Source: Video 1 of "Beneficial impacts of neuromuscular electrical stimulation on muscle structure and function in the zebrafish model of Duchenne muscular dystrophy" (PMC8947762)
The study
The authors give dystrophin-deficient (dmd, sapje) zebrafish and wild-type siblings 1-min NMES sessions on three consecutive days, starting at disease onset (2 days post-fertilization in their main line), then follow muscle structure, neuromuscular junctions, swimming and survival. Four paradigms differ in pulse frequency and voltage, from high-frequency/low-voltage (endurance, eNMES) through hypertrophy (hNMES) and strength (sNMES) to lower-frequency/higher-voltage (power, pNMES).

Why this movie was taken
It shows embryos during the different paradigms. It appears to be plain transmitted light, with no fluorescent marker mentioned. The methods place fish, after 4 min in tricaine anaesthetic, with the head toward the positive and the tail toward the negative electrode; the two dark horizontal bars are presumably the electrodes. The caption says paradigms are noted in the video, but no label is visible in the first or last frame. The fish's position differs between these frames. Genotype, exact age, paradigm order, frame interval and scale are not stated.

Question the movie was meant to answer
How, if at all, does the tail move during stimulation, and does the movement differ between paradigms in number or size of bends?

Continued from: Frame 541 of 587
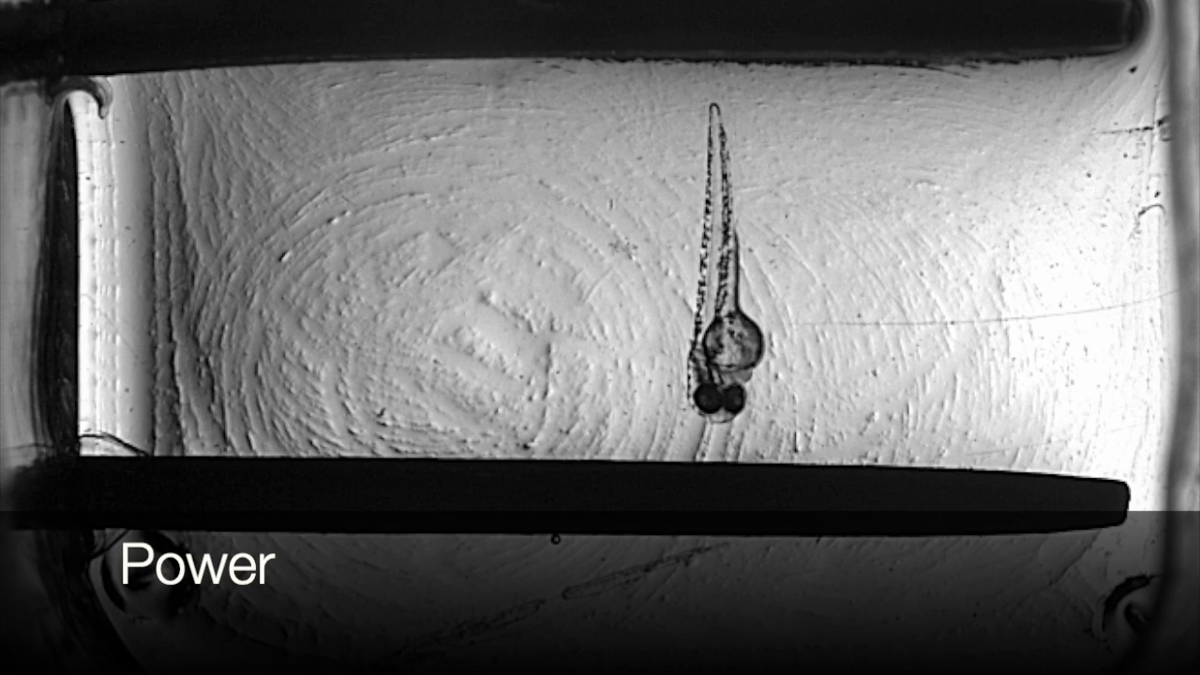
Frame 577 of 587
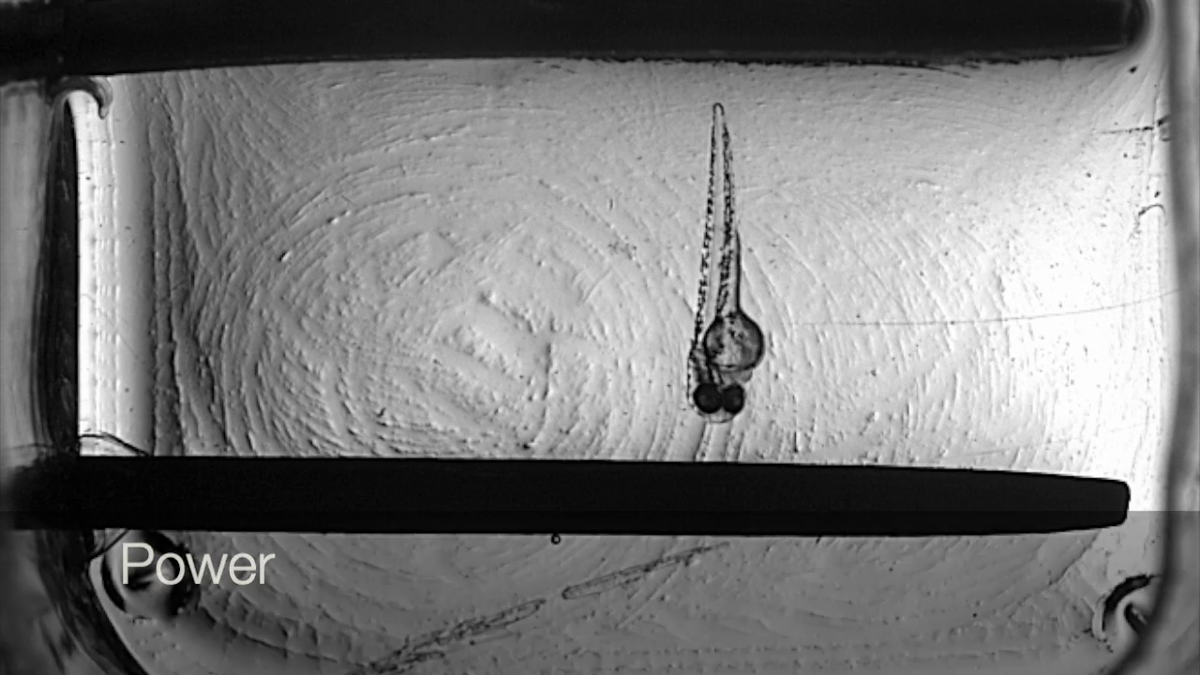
The pNMES fish's trunk and tail muscle twitches again. At frames 547 to 552 the tail is smeared from just behind the yolk to its tip and the head is blurred, while the yolk stays sharp; by frame 553 the tail is straight and sharp, and it stays so to frame 577. The fibres therefore contract briefly and relax fully, with no held bend.

This twitch follows the first by about thirteen recorded images, more than three times the usual sNMES spacing, as expected for lower-frequency pulses, although two twitches cannot establish a rhythm. It curves the body the other way: the tail end and head swing dorsally and the trunk bulges toward the yolk side. Nevertheless, the tail again comes to rest slightly further toward the yolk side, so the resting step does not simply record which way the body bent; friction with the dish may decide it.

Motion along nearly the whole tail fits many myotomes being activated. The smear spans a few percent of body length, so larger bends than in sNMES remain unproven.

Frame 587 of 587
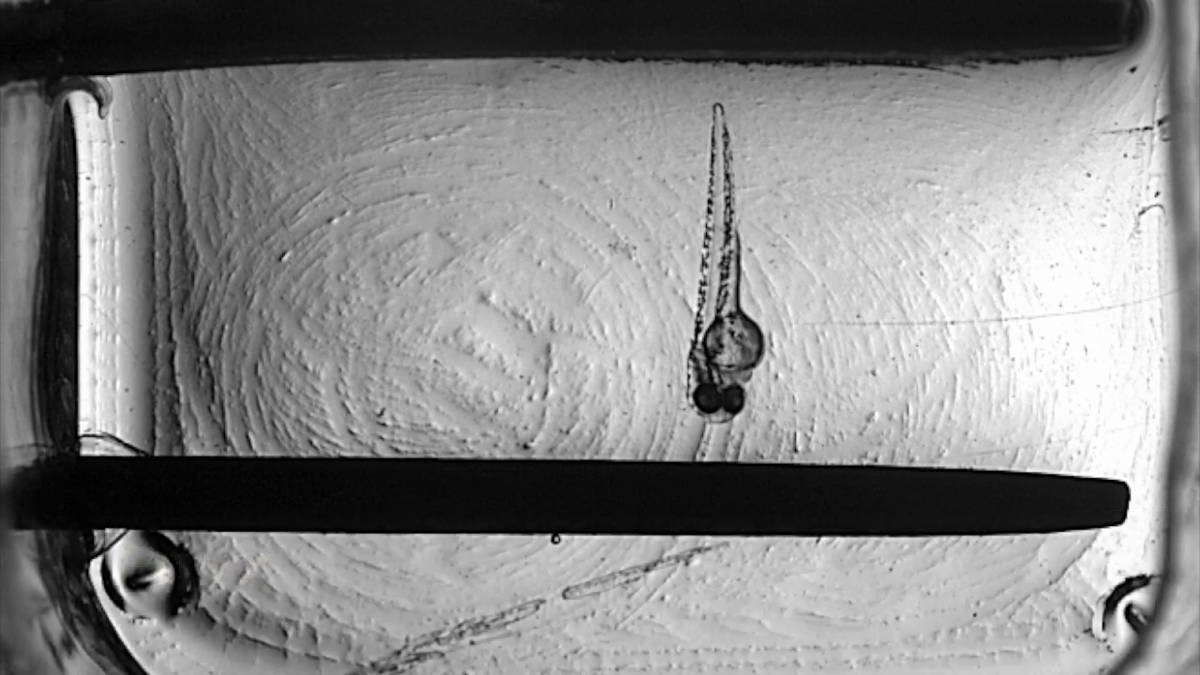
The pNMES fish's trunk and tail muscle ends the movie relaxed: the tail stays straight and sharp on the line it took after the frame 547 twitch, and the head and yolk hold their place. A quiet this long is expected, given the wide spacing of its twitches.

Across the movie, eNMES gave only flexures of about half a percent of body length or less, hNMES frequent small movements with a few bends of 1 to 2%, sNMES seven larger bends at a steady rhythm, and pNMES two widely spaced bends, each with full relaxation. This fits higher voltage activating more fibres, and lower frequency spacing the twitches apart. Direct activation of fibres is likely, since tricaine at a standard dose spared evoked contraction in 3-day larvae [PMC4121177]. It remains an inference, because pulses are not visible, each paradigm is represented by one recording, and fish tilt differs. Bend size in sNMES and pNMES cannot be firmly ranked, and nothing here shows whether dystrophin-deficient fibres were damaged or protected.

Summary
When fibres on one side of the zebrafish tail shorten, the tail bends; once they clear their calcium, the stiff notochord and skin help straighten it. Tricaine suppresses the fish's own nerve activity, but in 3-day larvae a standard dose did not block contraction driven directly by field pulses [PMC4121177]. Repeated twitches here are therefore probably evoked by pulses, many of them acting on the fibres themselves.

The movie shows four recordings, probably of different fish, with each recorded image held for about six movie frames. In eNMES (frames 1 to 150), the body made only tiny flexures, the largest near frame 30 and about half a percent of body length. In hNMES (151 to 301), small movements were frequent: a clear bend at 165 moved the trunk by about 1.5% of body length, smears followed at 279 and 291, and the resting line kept shifting. In sNMES (302 to 451), larger twitches came at 302, 321, 345, 369, 387, 411 and 435, the tail tip moving by up to about 6% of body length. In pNMES (452 to 587), two twitches came at 468 and 547. No bend was held, so the fibres relaxed between visible contractions.

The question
Yes: the tail moves, and the movement differs between paradigms. eNMES gave flexures barely above detection. hNMES gave frequent, small bends. sNMES gave seven bends, about one every four recorded images, reaching roughly 4 to 6% of body length at the tip in the larger ones. pNMES gave two bends of about 3%, thirteen recorded images apart. From hNMES to pNMES, movements became less frequent, and bends were larger in sNMES and pNMES than in hNMES or eNMES. This is consistent with higher voltage activating more fibres and lower frequency spacing the contractions. The limits are that pulses are not visible, sampling could miss or alias fast twitches, smear gives only a rough size, tilt differs, and each paradigm has one recording. sNMES and pNMES bend sizes therefore cannot be firmly ranked, and the eNMES tail reaches an electrode, which might restrain it.

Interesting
1. Bends reverse direction within a fish. In sNMES the tail swings toward the yolk side at 302, 321, 411 and 435, but the body curves the other way at 345, 369 and 387; the two pNMES twitches are also opposite. The field may activate both sides together, with small differences deciding which wins, giving sideways bends seen obliquely. Different phases of one twitch, caught at different moments, could also look like this, so confidence is moderate. Two-angle high-speed video with calcium imaging of left and right fibres would separate these.

2. Twitches move the resting fish in steps. The sNMES fish turned about 5 degrees, mostly after the twitch at 369, and the pNMES tail settled nearer the yolk side after both twitches although they bent opposite ways. I am confident of the steps, less of the cause; friction with the dish may matter more than which side pulled. Repeating the stimulation with the fish turned over would test it.

3. The eNMES fish flexed by half a percent of body length or less, trunk and ends moving oppositely while the yolk stayed still. Weak, nearly balanced contractions at low voltage would do this, and so could settling; confidence is low. Fast imaging with pulses on and off, and with neuromuscular transmission or contraction blocked, would distinguish settling, direct muscle activation and nerve-driven activation.

